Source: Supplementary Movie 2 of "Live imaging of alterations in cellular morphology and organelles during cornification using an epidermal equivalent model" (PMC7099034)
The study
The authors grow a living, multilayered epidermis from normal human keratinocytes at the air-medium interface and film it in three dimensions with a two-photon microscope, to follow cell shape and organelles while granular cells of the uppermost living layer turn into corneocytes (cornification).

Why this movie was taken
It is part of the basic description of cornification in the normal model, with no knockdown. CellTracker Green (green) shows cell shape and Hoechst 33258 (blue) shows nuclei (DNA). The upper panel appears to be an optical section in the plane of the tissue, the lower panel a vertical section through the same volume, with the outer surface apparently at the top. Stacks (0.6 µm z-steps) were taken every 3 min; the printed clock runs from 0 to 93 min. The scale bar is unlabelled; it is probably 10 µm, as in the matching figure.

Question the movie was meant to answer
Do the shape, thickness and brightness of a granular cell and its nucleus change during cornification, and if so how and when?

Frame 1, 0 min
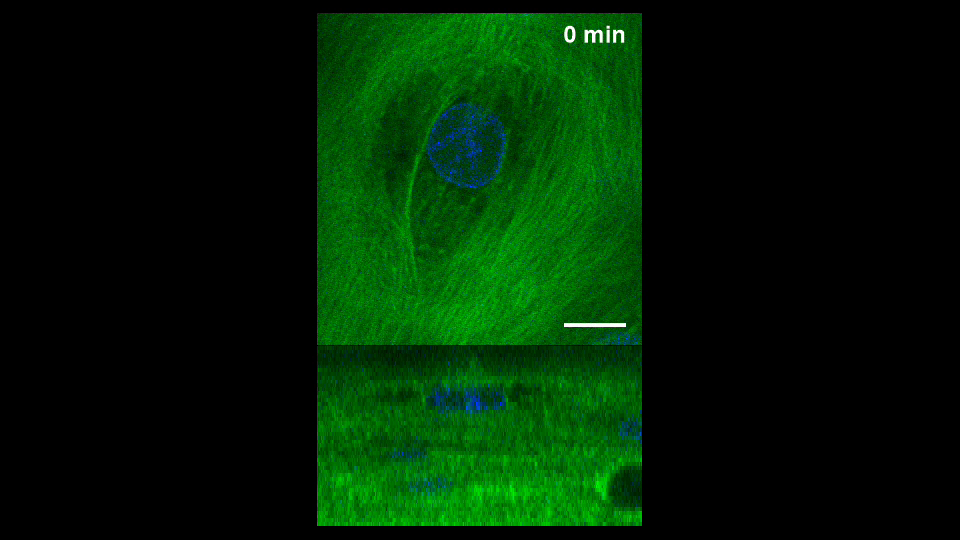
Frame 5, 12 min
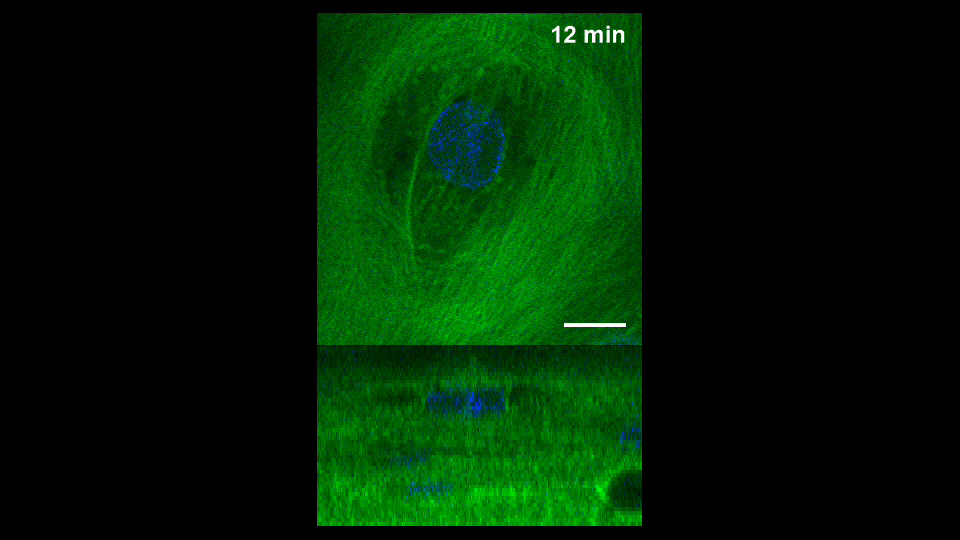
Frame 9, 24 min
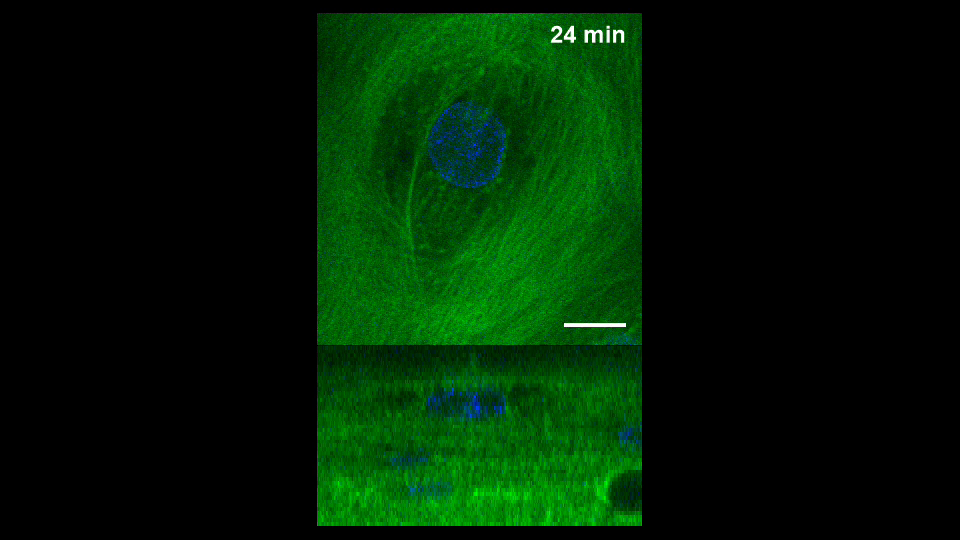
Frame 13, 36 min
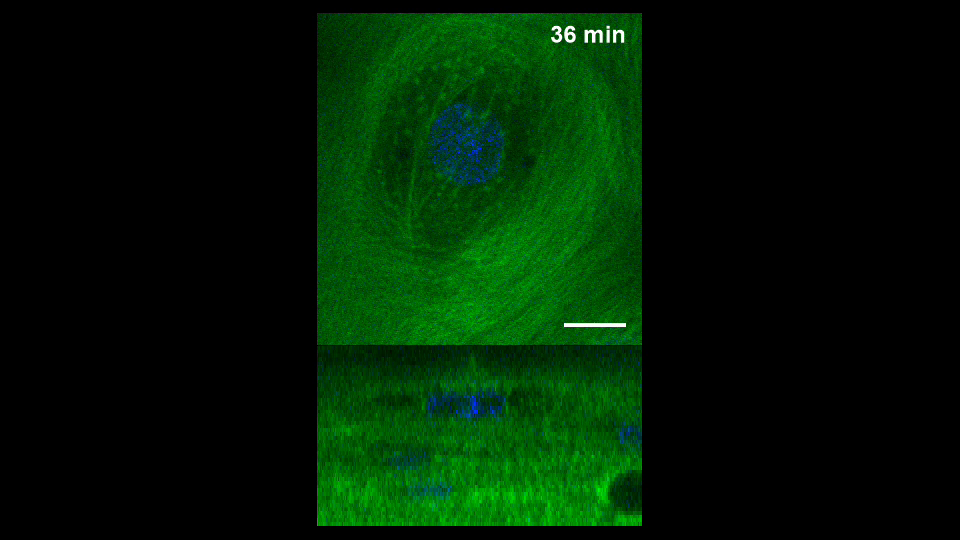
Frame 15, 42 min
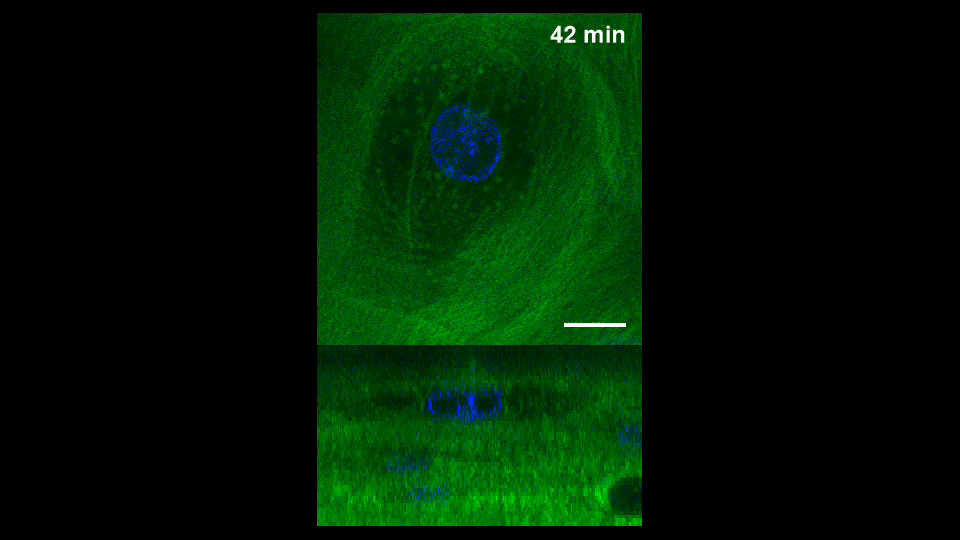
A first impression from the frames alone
The later leak site may coincide with a CellTracker-positive structure already pressed on the nucleus before cornification. Seen: in several early frames (for example 6, 9, 24-36 min) a small CellTracker-tinted patch overlaps this edge of the nucleus, with a dark spot close by. After the collapse the outline is indented on this side, and the haze grows there from about 69-72 min. Inference: a body or fold lying on the envelope could set where it creases and breaches, so the breach site would be fixed before the switch. The spatial match is only approximate and comes from one plane of one nucleus. The patch could simply be cytoplasm above the nucleus caught in the section.

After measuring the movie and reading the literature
Does an early dent mark DNA leak site?
In one skin cell turning into a dead surface cell, a strand of cytoplasm overlaps the edge of the nucleus close to where DNA dye later leaks first, but the one other cell that could test this did not follow the pattern, so cause cannot be claimed.

A granular keratinocyte that becomes a corneocyte flattens, and minutes later its DNA dye leaks out. The first reader saw that the leak begins where a CellTracker-positive structure had overlapped the nucleus. Was the breach site fixed in advance? The decisive test, three-dimensional tracking across many cells with a lamin label, cannot be run on these files, and the one independent cell with usable CellTracker and haze speaks against it.

The match itself is real in this nucleus. A green streak, one of the striations that cross the cell, ends on the upper-right nuclear edge, with a round spot beside it at 33-45 min. The rim is 24% greener at 60 degrees, Hoechst is notched at 60-80 degrees, and haze from about 69-72 min is strongest at 70-90 degrees. Movie 3, apparently the same nucleus in projection, agrees.

'Pressed on the nucleus' is less secure. Before flattening, the notch deepens when the section cuts higher (rho -0.77), and the projected outline shows none. The structure therefore probably lies over the upper shoulder. It is not a simple section effect, however: the green excess there does not vary with height, and the notch persists after flattening.

'Sets the breach' is not established. The match ranks 2-5 of 36 rotations for rim green in the main movie, 3-18 against Movie 3 depending on ring width, and 21-23 for the projected outline. Another green contact, at 230-240 degrees, does not leak first. The haze soon opens into several lobes, nearer to a general weakening than to one hole.

Other nuclei split. Movie 4 D has a dent at 30 degrees in its first frame and first haze at 20-30 degrees. Movie 4 C is ambiguous. In Movie 5, haze is strongest at 50-80 degrees, with a minor lobe at 200, while the greenest rim is at 280-300 and the deepest notch at 180-190. So a dent fits in 2 of 4 nuclei, counting the one that prompted the idea.

The paper reports the leak in 14 of 17 cells and blames collapse of the lamina; it does not ask where the leak starts, in text or in Figs 1, 2 and S5. Bundles pressing on nuclei at rupture sites are known in cancer cells.

Conclusion: the overlap is confirmed; its causal reading cannot be told. A bystander strand is about 60% likely, a predisposing contact or dent about 22%.

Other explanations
(1) A pre-existing dent or contact biases the breach, about 22%. For: alignment in this nucleus; Movie 4 D, dent at 30 deg and first haze at 20-30 deg at all three thresholds. Against: Movie 5; D's whole-outline rotation rank is only 17-20 of 36, and D was already in transition with one early frame; second contact here does not leak first.
(2) Haze direction is set by cytoplasm (free space or filament direction) rather than by the envelope, about 15%. For: radial lobes; the frame 29 plume lies in a CellTracker-poor zone. Against: not tested in three dimensions; the dark zone could itself be display mixing.
(3) Haze or patch is a display or compression artefact, about 3%. For: blocky haze in frames 27-29, and the authors applied median or smoothing filters and drift correction. Against: same haze in Movie 3 and Fig. 1f.

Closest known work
Nearest: PMC5527285 (passages opened): actomyosin bundles lie on nuclear compressions next to envelope rupture sites, more than 80% F-actin-associated, in PPP1R12A-depleted cells. Same idea that a cytoplasmic structure pressing on the nucleus sets the breach; differs in cell type, in identified actin, and in not being cornification. PMC8928808 (passages opened): high positive Gaussian curvature dilutes lamins and favours rupture. PMC12468283 (review, passages opened): keratohyalin granules deform the nucleus, hypothesised to aid its degradation; no leak site. PMC5854575 (passages opened): filaggrin granules move to and lie within the limits of the nucleus; no rupture. PMC8184862 (passages opened): lamina dispersal, and cites autophagosomes at nuclear indentations in keratinocytes. PMC7099034 (opened): the leak itself. What is left as new: only whether an early contact or dent predicts the leak position in cornification, which none of the searches found tested and which is not established here.

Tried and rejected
Radius-based haze rings can be biased by concave outlines, so distance-based rings and several thresholds were used. Movie 5 segmentation failed in checks and is replaced by; notch ranks there 18-29 and green ranks 27-28 of 36. Its haze is not LysoTracker bleed-through: blue at 60 deg rose from 11.8 to 54.0 while red stayed at 53-57. Movie 4 C: the -2 px residual at 170 deg matched a haze peak at 170-180 deg, rank 1-2 in the wide ring but 10-14 in the narrow ring; the visible notch lies lower, in a sector shadowed by a neighbour, and a second lobe sits at lower right, so not counted. Movie 4 has Hoechst only and is pseudocoloured, so haze is not linear. No repeated frames. Rotation ranks are not independent tests, since neighbouring angles are correlated.

